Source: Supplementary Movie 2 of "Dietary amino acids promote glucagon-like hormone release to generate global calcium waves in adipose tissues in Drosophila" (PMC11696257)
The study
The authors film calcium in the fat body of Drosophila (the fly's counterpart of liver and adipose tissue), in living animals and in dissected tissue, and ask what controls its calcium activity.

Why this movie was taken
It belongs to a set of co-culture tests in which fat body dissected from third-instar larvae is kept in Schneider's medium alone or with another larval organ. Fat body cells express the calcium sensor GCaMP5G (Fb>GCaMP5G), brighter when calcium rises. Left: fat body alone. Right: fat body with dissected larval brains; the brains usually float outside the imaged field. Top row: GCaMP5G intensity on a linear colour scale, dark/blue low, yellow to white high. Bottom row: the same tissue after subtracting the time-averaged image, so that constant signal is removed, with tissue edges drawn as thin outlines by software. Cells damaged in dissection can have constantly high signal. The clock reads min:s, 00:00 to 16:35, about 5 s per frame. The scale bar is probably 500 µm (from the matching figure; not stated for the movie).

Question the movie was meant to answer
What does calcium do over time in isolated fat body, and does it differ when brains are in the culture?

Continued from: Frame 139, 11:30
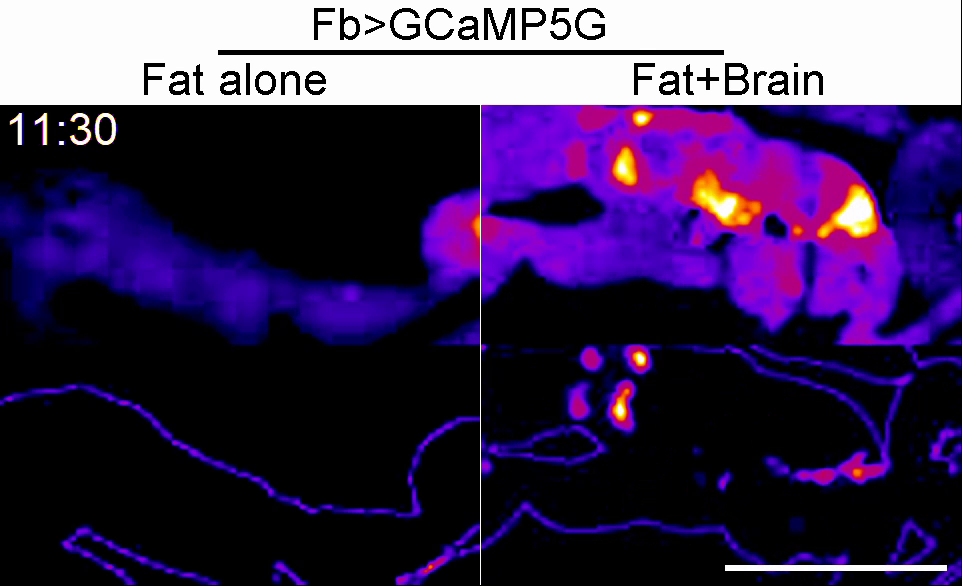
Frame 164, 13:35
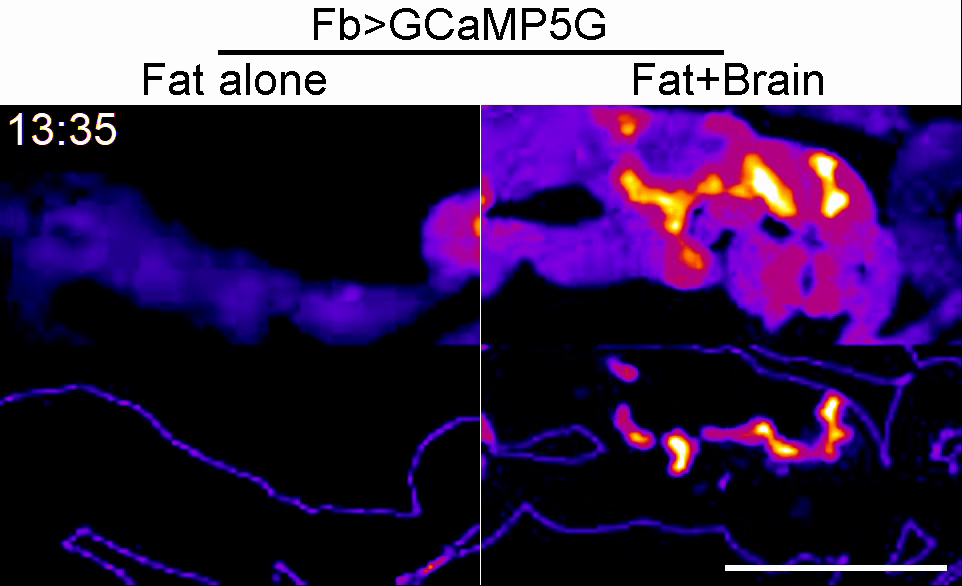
With brains present, the upper broad sheet starts another wave from within tissue that had gone quiet. A faint C-shaped rise at 12:40-12:45, a little under two minutes after the 10:55 firing, spread by 13:15 into arcs around a quiet centre at roughly 2-3 µm/s if the bar is 500 µm. At 13:00-13:05 a separate focus lit at the inner lobe's upper margin, its fourth start about 140 s after the last. By 13:35 the two have joined across the gap region and over the fold.

In the upper arm, fronts met at 12:00-12:05 and died by 12:25. Foci in the outer strip fused by 12:20 and parted into fronts; the inward one ran at roughly 4 µm/s and met the expanding ring near the slit tip. Its lower part then faded, leaving a bright focus, as expected where cells ahead had just fired.

The end-lobe arc's outer part ran strongly to the lower margin by 12:10, while small foci lingered by the gap and inner lobe. At 12:55 the inner lobe's lower margin fired, and by 13:15 cells across the fold had joined, again supporting a conducting bridge there.

Isolated fat body stays silent.

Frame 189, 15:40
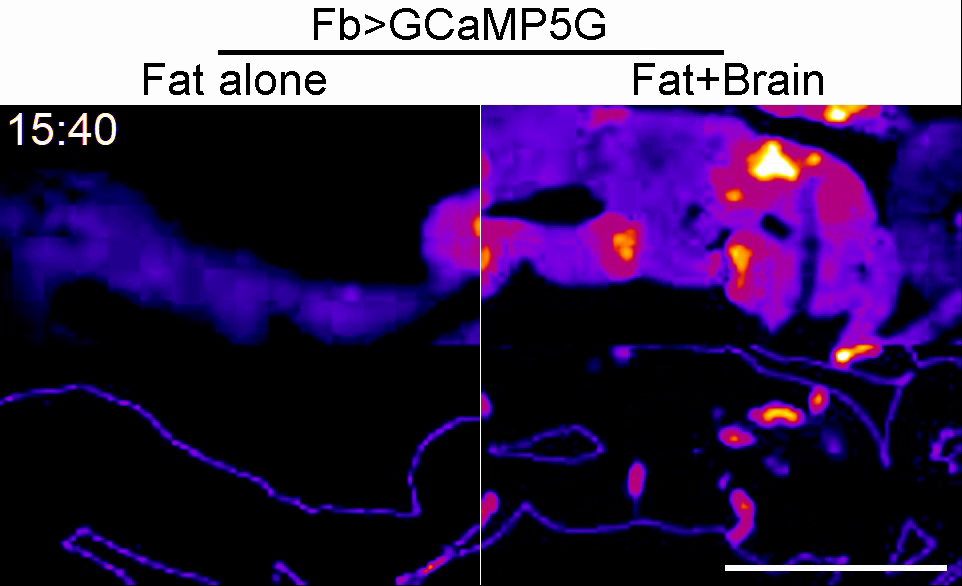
With brains present, the upper broad sheet fires again from within: the previous ring's pieces had run into the upper arm and down the outer end lobe, leaving the sheet quiet at 14:15, yet at 14:35 a new C-shaped ring began there. That is about 110 s after the last start, so the roughly two-minute rhythm holds. The ring's arm-facing side died by about 15:25. The opposite arc ran toward the end lobe at roughly 5 µm/s if the bar is 500 µm. A focus at the inner lobe's upper margin, the second start site, lit at 15:20-15:25, again after about 140 s, and the two merged into the foci seen there at 15:40.

In the strip, a patch lit at the lower edge at 14:45 and by 15:15 had split into fronts moving apart, supporting a local start; the inward front has since narrowed. A focus beside the lobe border from 15:10 was followed by firing along the inner lobe's margin, suggesting relay across that border. A separate-looking tissue piece above the lobe also fires at 15:40, as it has about every two and a half to three minutes, compatible with a diffuse factor, though a connection outside the field is possible.

Isolated fat body stays silent.

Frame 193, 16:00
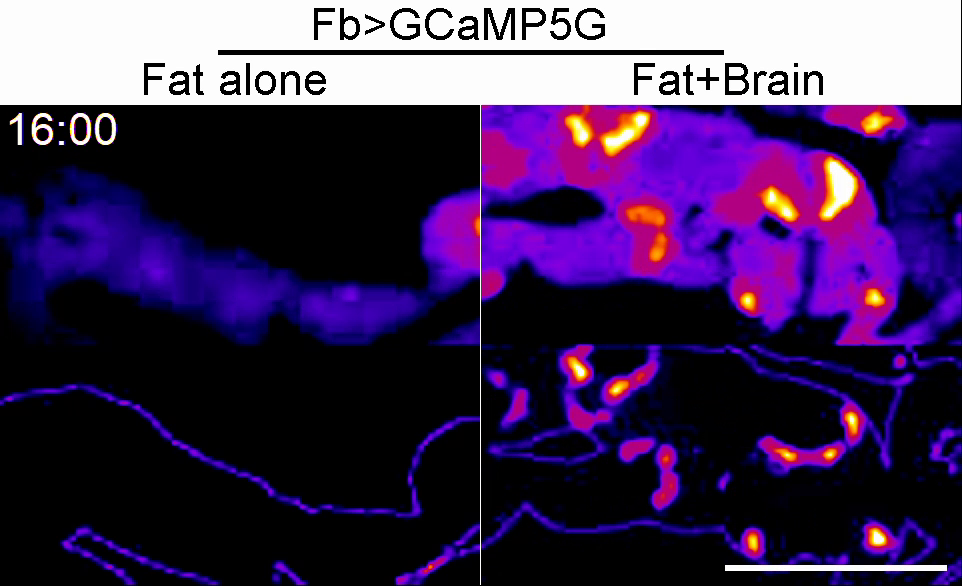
With brains present, the fat body fires from several places at once. At the upper margin where sheet meets arm, two foci at 15:45 grew by 16:00 into a broken ring, fitting a local start, though a wave entering from beyond the field is possible. Another front comes in along the arm toward it, so a collision looks likely.

The strip's narrowed front widened again to span the strip by 15:50. Its upper end then curled around the slit tip toward the arm, while the front advanced at roughly 3 µm/s if the bar is 500 µm, as expected where neighbouring cells are excitable on both sides.

In the upper end lobe, foci on both sides of the fold fused by 16:00 into one arc descending toward the gap, again crossing the fold. The inner-lobe front shrank to a remnant that re-brightened at the lower margin. A focus also lit low in the outer lobe, far ahead of the arc and too far from the inner one for visible relay, suggesting another local start.

Isolated fat body stays silent.

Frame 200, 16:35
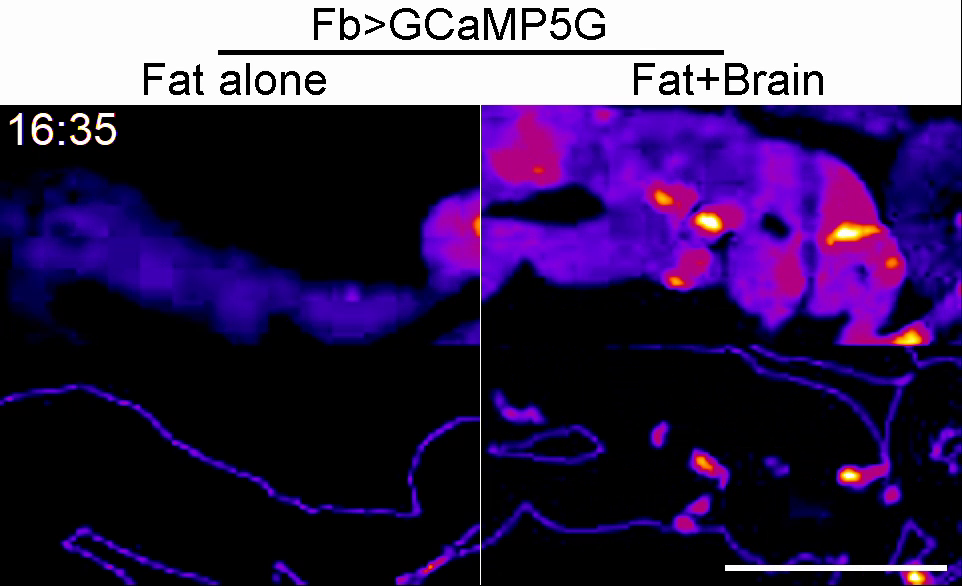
With brains present, the fat body's waves mostly annihilate or break up where they meet. The collision expected in the upper arm occurred: the ring's arm-facing arc and the arm front fused into a strong patch by 16:20, and only a weak trace remains. The ring's other arc met the strip wave at the slit tip by 16:10. The merged activity did not vanish but shrank to foci that crept into the broad sheet, one brightening beside the lobe border by 16:30, probably relayed through the few cells that had recovered.

The low outer-lobe focus split into parts moving up the margin and down the tail, supporting a local start. The upward part now nears the arc's outer piece, which descends at roughly 3 µm/s if the bar is 500 µm; the inner piece died near the gap.

Isolated fat body ends without a single propagating wave. In this pair, sustained waves accompany brains, fitting a brain-derived factor acting on excitable, coupled cells, but the movie identifies neither the factor nor the channels, and one preparation each cannot exclude tissue differences.

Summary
Fat body cells with brains present behave as a coupled excitable sheet. A calcium rise in one group recruits its neighbours as a front moving at roughly 2-6 µm/s (if the bar is 500 µm), and the cells behind then clear calcium. Probably IP3 or calcium passes through gap junctions and triggers ER release, followed by refractoriness; this movie does not show these molecules. Activity was already under way at 00:00 and continued to 16:35. The upper broad sheet began eight waves in one region, near 00:30, 02:30, 04:25, 06:40, 08:45, 10:55, 12:40 and 14:35. The upper inner lobe started from one spot at 05:50, 08:15, 10:45, 13:05 and 15:20, and the strip fired about every 2.5-2.8 minutes. Many meeting fronts died (03:50-04:05, 11:15-11:30), while others fused and ran on or shrank to foci that re-expanded (08:10-09:00, 10:30-10:50). Isolated fat body kept low, steady GCaMP5G, apart from brief, non-spreading events: a patch about 45 µm across in its end lobe (07:50-08:25) and weak brightening in a piece at the field margin (04:40-05:05, about 07:00-07:10).

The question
The movie answers both parts clearly for this pair of preparations, but the cause only partly. Isolated fat body produced no propagating wave in 16:35, whereas fat body with brains produced them throughout; 06:20, 09:25 and 11:30 show the contrast well, and 16:35 shows that it lasts. A brain-released factor fits, especially as no brain is visible touching the tissue. Companion movies of the same study narrow this: with AKH added, control isolated fat body makes waves while tissue lacking the AKH receptor makes none. AKH comes from the corpora cardiaca in the ring gland beside the brain (PMC8733639), so it is a strong candidate if that gland stayed attached, which this movie does not show. There is one preparation per condition and no onset after brain addition. The isolated tissue is also dimmer, so lower sensor level, thickness or health could hide weak activity or contribute to the difference.

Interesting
First, the upper broad sheet restarts every 105-135 s, and the upper inner lobe every 135-150 s. Several starts (04:25, 12:40, 14:35 in the sheet; 05:50, 10:45 in the lobe) arose from quiet tissue, so a few unusually sensitive cells may set local rhythms. Other starts are less clean: those near 06:40 and 08:45 followed lingering remnants. I am confident of the recurrence, less of a pacemaker. Ablating those cells, or mapping start sites in many explants given brain-conditioned medium, would test it.

Second, some waves shrink to a focus and then re-expand (08:10-09:00, 10:30-10:50), while others die. Patchy recovery or patchy coupling could decide this. The behaviour is clear, the cause a guess. Local IP3 uncaging at set delays after a wave would measure recovery; gap-junction knockdown in clones would test coupling.

Third, isolated fat body fired in small patches without spreading. In a companion movie, innexin 2 knockdown leaves fat body cells flashing singly or in small clusters without broad fronts, so firing and relay can be separated. Brain factors may be needed for relay as well as for firing. Confidence is low: the isolated events were few, and some lie in possibly damaged cells. Uncaging IP3 in isolated tissue, with and without conditioned medium, would show whether a local rise spreads only with the factor.

